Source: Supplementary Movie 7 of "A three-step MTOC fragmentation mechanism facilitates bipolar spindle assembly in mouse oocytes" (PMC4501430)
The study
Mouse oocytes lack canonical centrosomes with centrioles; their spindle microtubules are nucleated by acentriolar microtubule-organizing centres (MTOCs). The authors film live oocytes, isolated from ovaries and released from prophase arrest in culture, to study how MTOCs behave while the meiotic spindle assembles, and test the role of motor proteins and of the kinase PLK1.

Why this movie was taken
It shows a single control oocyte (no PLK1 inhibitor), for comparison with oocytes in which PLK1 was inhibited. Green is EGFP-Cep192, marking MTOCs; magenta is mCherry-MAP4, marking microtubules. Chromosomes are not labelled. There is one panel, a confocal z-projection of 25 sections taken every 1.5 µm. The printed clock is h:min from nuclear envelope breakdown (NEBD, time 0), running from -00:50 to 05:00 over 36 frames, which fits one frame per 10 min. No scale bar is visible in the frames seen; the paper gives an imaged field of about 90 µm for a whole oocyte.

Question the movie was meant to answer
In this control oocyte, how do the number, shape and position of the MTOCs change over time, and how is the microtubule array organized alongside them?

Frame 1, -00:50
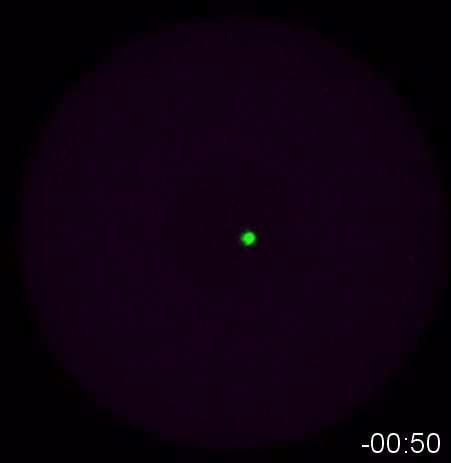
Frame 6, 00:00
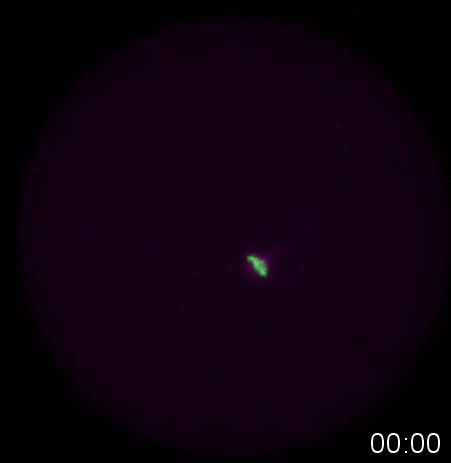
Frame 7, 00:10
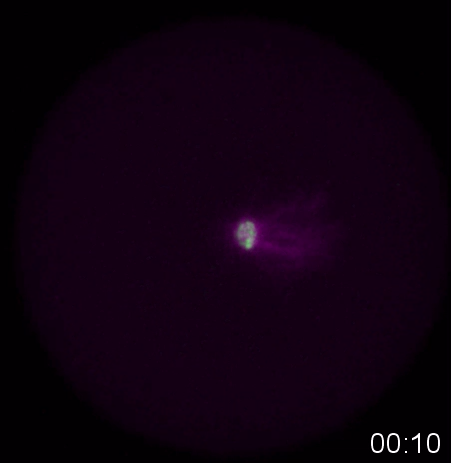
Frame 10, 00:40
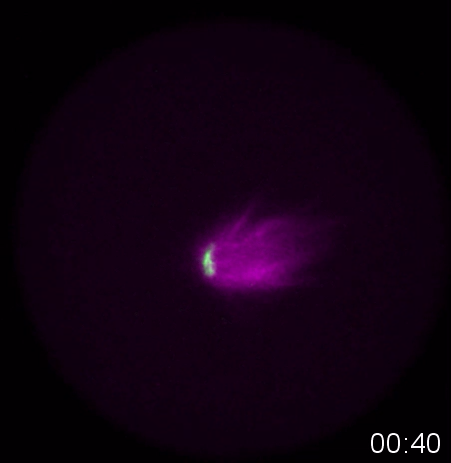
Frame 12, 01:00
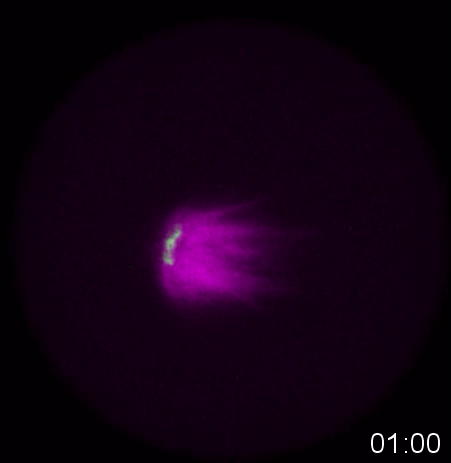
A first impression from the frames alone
The MTOC stays in one piece for about an hour after breakdown and fragments only inside the microtubule array. Seen: one round focus stretches only to a ribbon of about 6 µm by 00:00, persists as one plate to 01:00, then breaks into about ten or more foci by 01:40. Established: mouse oocyte MTOCs commonly stretch and begin to fragment on the nuclear envelope. As recorded in the notes, other uninhibited oocytes of this study spread or scatter MTOCs by breakdown. Inference: envelope-based stretching may be weak here, yet scattering of foci and bipolarity are still reached, so spindle-based fragmentation may partly compensate for a missed earlier step. Fragmentation starts as the array becomes wider than the plate, so surrounding microtubules may do the pulling.

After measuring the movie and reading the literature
MTOC stays whole an hour after nuclear breakdown
In this one untreated mouse egg cell the single structure that grows the spindle stays in one piece for about an hour after the nucleus opens and then breaks into many small foci, which is the rare delay the authors chose this movie to show.

Mouse oocytes usually pull their MTOCs into ribbons and pieces on the nuclear envelope before breakdown, then break them further inside the new microtubule array. In this one oocyte the first step hardly happened. The Cep192 focus is one object through 1:00 at five thresholds, begins to part at 1:10-1:20, and is 5-8 pieces at 1:30. It lengthens from 3.7 µm to 5.9 µm by breakdown and to 9.3 µm at 1:00. A face-on view at 0:10 shows a continuous, mottled disc, so the single piece is not merely a plate seen on edge; pieces below resolution remain possible. The first reader saw this correctly, except that the plate lengthens throughout rather than just persisting, and late counts are lower limits because signal drops below threshold.

None of 3 other uninhibited oocytes has a compact single MTOC at breakdown, though 1 of the 3 keeps a long ribbon that breaks up only afterwards. The one BicD2-CT oocyte stays compact to breakdown; the one BI 2536 oocyte never fragments.

The interpretation is partly supported. What cannot be tested here is the cause: motors and PLK1 activity were not recorded. Weak stretching is the best reading (0.6). The pre-breakdown speed, 0.02 µm/min per edge, is at the dynein-blocked level, and the 1.67-fold lengthening matches 1.70-fold in BicD2-CT, against a BicD2 control that reaches 3.2-fold and then 14 pieces. That later break-up can stand in for stretching was shown by the authors: MTOC number rises after breakdown with BicD2-CT, monastrol abolishes it, and spindles form on time.

Three measurements go against parts of this. The array beside the plate is already wider than it at 0:20, so widening is not the trigger. Swelling of the MTOC is small and uneven, 1.3-fold at breakdown against 2.2-fold in BicD2-CT, so a late PLK1 step is not excluded. And the array stays round in projection from 2:00 to 4:20, later than BicD2-CT or control oocytes, which are bipolar by about 3 h; an end-on view may contribute. Bipolarity is reached, but compensation here is slow at best.

The source paper reports the finding outright. This movie's caption is 'Delayed MTOC fragmentation in control oocytes causes transient monopolar spindles', and the text calls such oocytes rare. The observation is real and already the published point of the movie; only these per-oocyte numbers are added.

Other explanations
1. Late or partial PLK1-dependent decondensation, about 0.3. For: one-sided monopole, bipolarization as late as in BI 2536 oocytes, area rise of only 1.3-fold at 0:00, and clear dimming only from 1:00 on. Against: some swelling from -0:20, and full fragmentation, which the one BI 2536 oocyte never shows. Not separable in projection. 2. Tag excess (EGFP-Cep192 or mCherry-MAP4) holding the MTOC together, about 0.05: other controls with the same tags scatter by 1:00 or by breakdown (Fig. 5e, Supp. Fig. 12a); level in this oocyte unknown. 3. Several MTOCs clustered below resolution, about 0.05 as the main account: continuous face-on disc at 0:10 speaks against it, but cannot exclude it. 4. First reader's trigger, fragmentation when the array becomes wider than the plate: came out against. Near the plate the array is wider at 0:20 (8.0 against 6.4 µm) and 1.7 times as wide at 0:40, 30 min or more before separation. Pulling by microtubules in general stays possible. 5. Mislabelled inhibited oocyte: ruled out by caption and by full fragmentation.

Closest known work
PMC4501430 (source, opened): same oocyte, same event, and the compensation experiment; it lacks only per-oocyte measurements. PMC8102010 (opened, passages): Aurka knockout oocytes keep 1-2 unfragmented aMTOCs, about 55% with monopolar spindles; same link, but by gene loss. PMC6168266 (opened, passages): aMTOCs stretch and fragment on the envelope; tests premature, not late, fragmentation. PMC4319955 (opened, passages): PLK1 inhibition and MTOC proteins; no delayed control in the passages read. PMC5797964 (not opened; search abstract only): sorting and clustering of MTOCs. Left as new: only the numbers for this one oocyte.

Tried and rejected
Array-width trigger (array wider than the plate from 0:20). Edge-on illusion (face-on disc at 0:10). Threshold artefact (five thresholds). Saturation or repeated frames in the main movie (none). Swap of control and inhibitor movies (caption and outcome). Clear on-time decondensation: weakened, area falls back at 0:00 and 0:20. s7 intensity not used: the MTOC leaves the imaged depth in frames 3-6 and saturates later. s3 frames are held at -00:04, so its printed clock was used. The KIF11-after-breakdown test and the Cep192 level test cannot be run on these movies. One script failed on import and was rerun.

